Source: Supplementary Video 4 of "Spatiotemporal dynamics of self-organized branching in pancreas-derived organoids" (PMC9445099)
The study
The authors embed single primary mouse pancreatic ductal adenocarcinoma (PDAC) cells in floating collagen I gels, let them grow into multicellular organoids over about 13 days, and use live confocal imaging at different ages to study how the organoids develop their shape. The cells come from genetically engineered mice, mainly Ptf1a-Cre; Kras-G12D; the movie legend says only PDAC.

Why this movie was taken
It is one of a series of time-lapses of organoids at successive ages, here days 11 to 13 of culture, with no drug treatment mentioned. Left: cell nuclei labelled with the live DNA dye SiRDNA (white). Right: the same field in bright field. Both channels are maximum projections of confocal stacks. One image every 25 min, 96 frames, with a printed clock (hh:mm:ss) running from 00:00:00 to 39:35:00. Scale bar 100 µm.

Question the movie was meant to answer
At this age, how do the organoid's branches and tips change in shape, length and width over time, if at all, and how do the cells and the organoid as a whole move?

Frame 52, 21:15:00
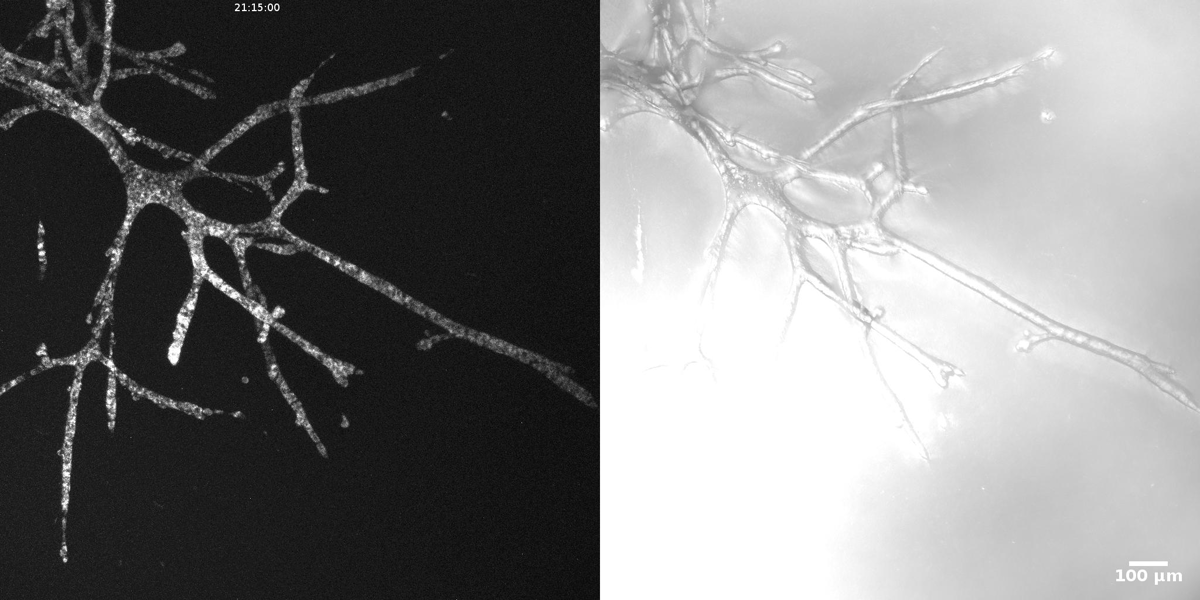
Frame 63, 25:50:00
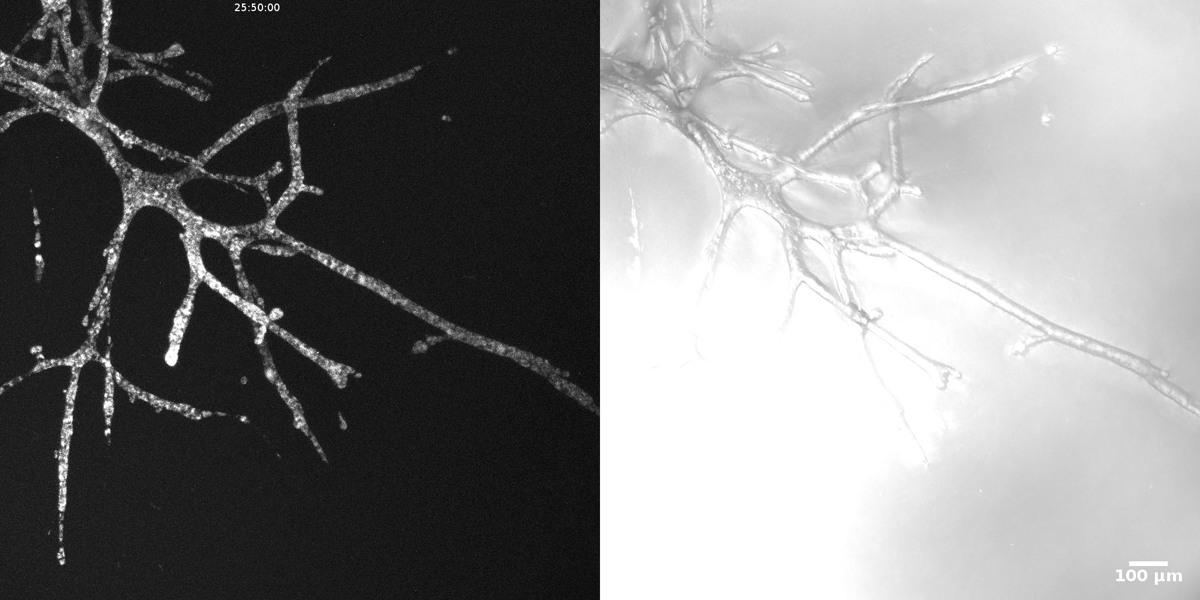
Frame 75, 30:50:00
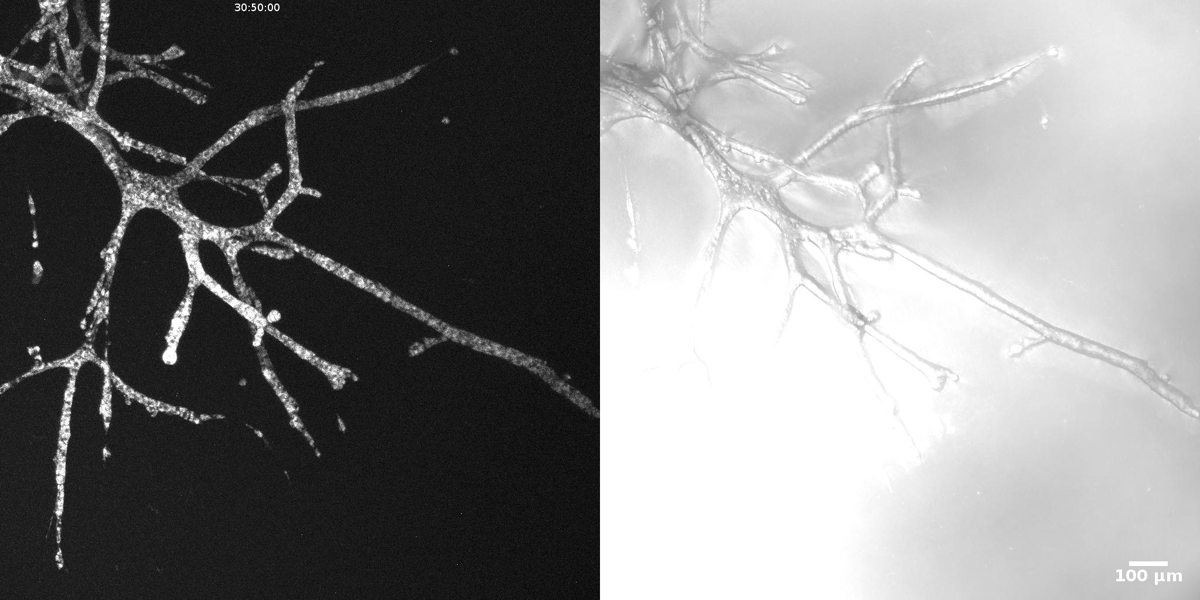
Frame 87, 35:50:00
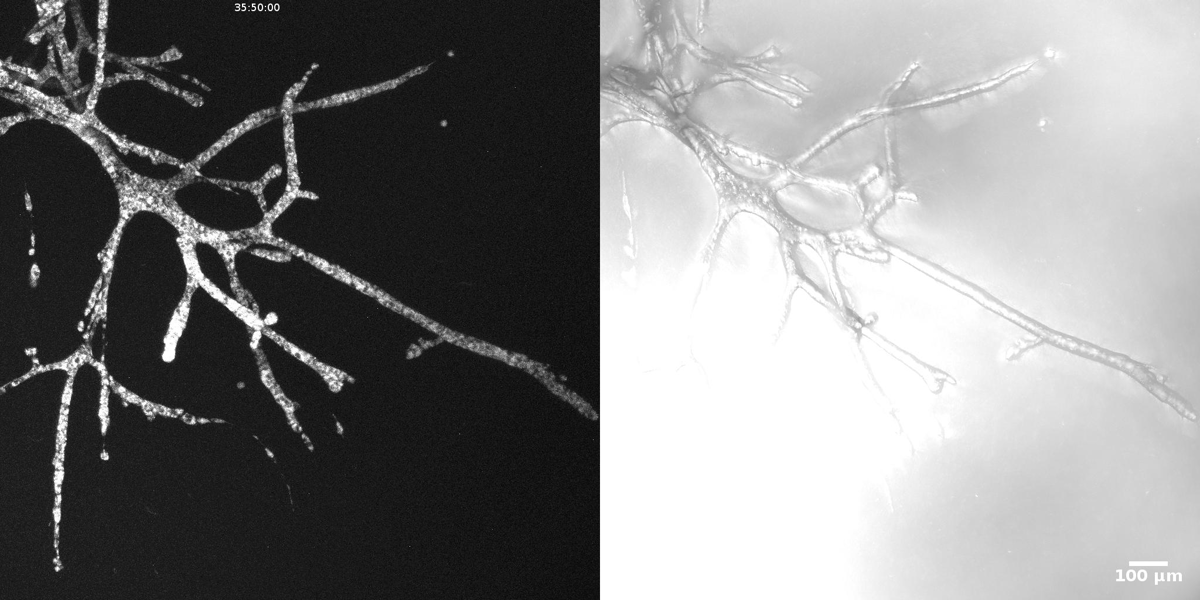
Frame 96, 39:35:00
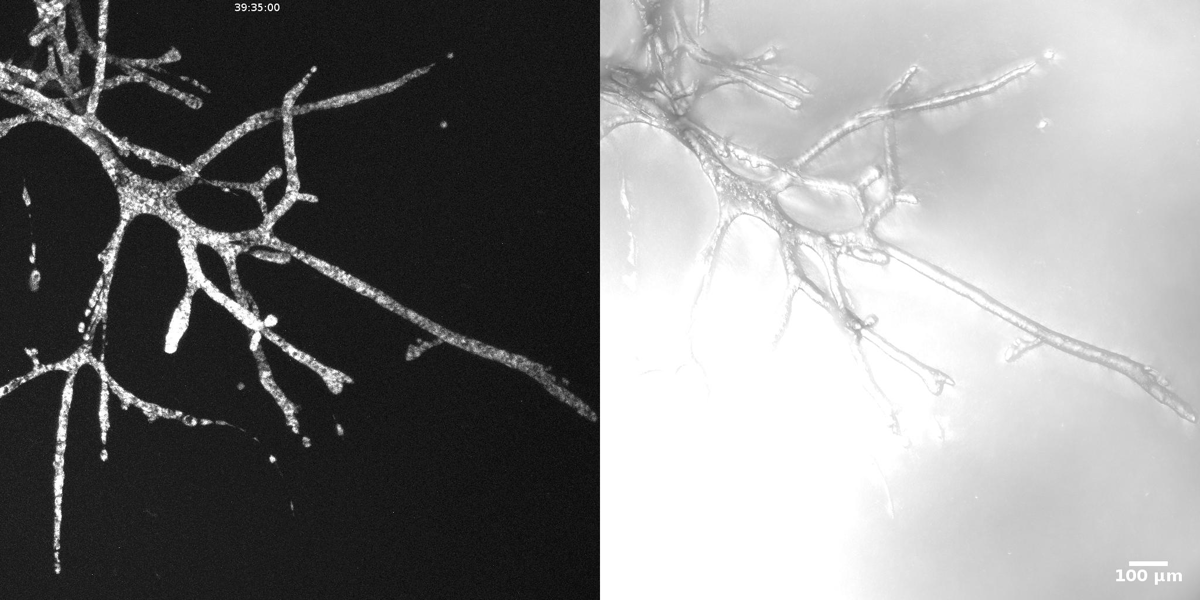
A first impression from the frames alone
The retracting tip briefly takes a pearled shape before becoming a smooth club. Seen: a nearly spherical, densely labelled terminal bulb sits on a constricted neck, with a second swelling behind it, clearest around frames 68-77. The neck then fills and the two swellings become one spindle or club. Inference: this two-swelling sequence resembles surface-tension-driven pearling and coalescence of a contractile tissue cord once tip grip is lost. It could equally be clumps of cells moving back along the branch, or local division. A transient neck would make bud formation a mechanical intermediate rather than simple tip growth.

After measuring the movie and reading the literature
Bulb-tipped tumour branch shortens toward a fixed waist
The end of one pancreatic tumour organoid branch really does carry a rounded bulb on a narrower waist, but the waist is there for a day, never pinches, and disappears as the branch shortens and thickens, which fits the retraction and tip rounding the authors already describe better than a surface-tension pearling event.

What could not be tested comes first: there is no myosin inhibition, ablation, 3D stack or collagen image for this branch, so the cause of its shape is inferred. The evidence is one branch.

Late in culture these pancreatic tumour organoids stop extending, thicken and pull back. The first reader saw the brightest central branch end in a ball on a neck, with a second swelling behind, merging into a club, and suggested surface-tension pearling.

The ball and waist are real. The DNA bulb is clipped to white, but Movie S11 turns out to be the same branch in a bright-field slice on the same clock and shows the same outline. In bright field the waist is narrower than the bulb in 61 of 61 frames from 24 to 84 at two thresholds, so it lasts about a day rather than briefly. Its width stays at 37.2 +/- 0.8 um while the segment behind widens from 43 to 59 um. It also keeps its place, 178.6 +/- 3.8 um from the crotch, while the tip comes back at 0.76 um per frame over frames 56-84. The branch shortens from 244 um at frame 56 to 196 um at frame 96, fastest when the waist vanishes.

Pearling predicts a thinning neck and separate beads. There is no second bead, only a one-sided shoulder, and the spacing of 41-51 um is under half the classical limit, though that limit assumes a free liquid cylinder. Against my reading, the DNA waist narrows by about 4 um between frames 50 and 76, the DNA channel shows little waist at frames 34-55 because the search stopped short, and a volume proxy of the bulb grows at frames 60-71, which shortening alone does not explain.

I favour a rounded tip drawn back while the segment behind thickens, the waist being the last thin stretch. A collagen ring is possible: the paper images collagen cavities around other branches (Fig. S1e). A microlumen in the bulb is possible too.

The source paper already states that tips retract, round up and thicken into buds, and presents this branch as its example of retraction. The nearest other paper, on the same organoids, shows that raised contractility makes thin branches retract and form bud-like structures. None of the 5 other tips inspected and none of 3 independent movies repeats the waist. What is left is a geometric detail on one branch; interest is low.

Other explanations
(a) Surface-tension pearling then coalescence, the first reader's idea (about 8%). For: round bulb, smooth final club, 4 um narrowing of the DNA waist. Against: bright-field waist constant in 61 of 61 frames; no second bead; DNA bulb-to-next-maximum spacing 15-19 px (41-51 um, frames 71-77), under half the classical cutoff, pi x diameter, about 100 um for a 32 um cord. That cutoff is for a free uniform liquid cylinder; an end effect in a collagen-encased tissue could break it. Tip rounding by tissue tension without pearling is compatible with the best explanation.
(b) Local collagen ring or cage holding the waist (about 15%). For: fixed width and place while both sides widen; Fig. S1e shows collagen cavities around thickening branches and tubular tip ends. Against: no collagen image of this branch; an unthickened stretch predicts the same.
(c) Microlumen or fluid swelling of the bulb (about 7%). For: small dark hole in DNA frames 64-75, bright centre in bright field 74-79. Against: defocus, clipping, hole only a few pixels.
(d) Division or cell inflow as sole cause (about 4%; likely contributor). For: rising volume proxies. Against: nuclei not countable, dye brightening.
(e) Saturation alone (about 1%): ruled out by bright field.

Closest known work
Nearest: PMC9445099 (source, opened): reports retraction, rounding and thickening into buds, with a movie of this very branch. Left as new: the waist, its fixed place and its loss, on one branch.
PMC11269295 (opened by passages, same PDAC system): thickening-phase branches retract, lose spiky protrusions and round into bud-like ends; calyculin A stops extension, makes thin branches retract and form buds, and stem cells can retract along the carved collagen path. Same behaviour with a contractility test; no waist in the passages read.
PMC4582177 (opened by passages): human mammary organoids in floating collagen need contractility for alveolar tips. Different tissue.
PMC8115695 (opened by passages): mammary branches stop invading near day 10, round up and form end buds within a plastic collagen cage; relevant to rival (b).
Search hits only, not opened: PMC12176653, PMC10903482, PMC7675981. Pearling searches returned no tissue-cord pearling case in collagen; that is a title and abstract search only.

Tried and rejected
Saturation as sole cause: rejected by bright field. S4 bright field at this branch: washed out after the first frames. Nuclear counts: impossible in a clipped projection. Row-based waist tracking: failed at frames 27-48, replaced by perpendicular profiles at two thresholds. DNA waist search window too short before about frame 56. Length before about frame 14: unreliable. Repeats in sibling tips and in S3, S5, S10: none. Last S5 frame viewed is black and was ignored.

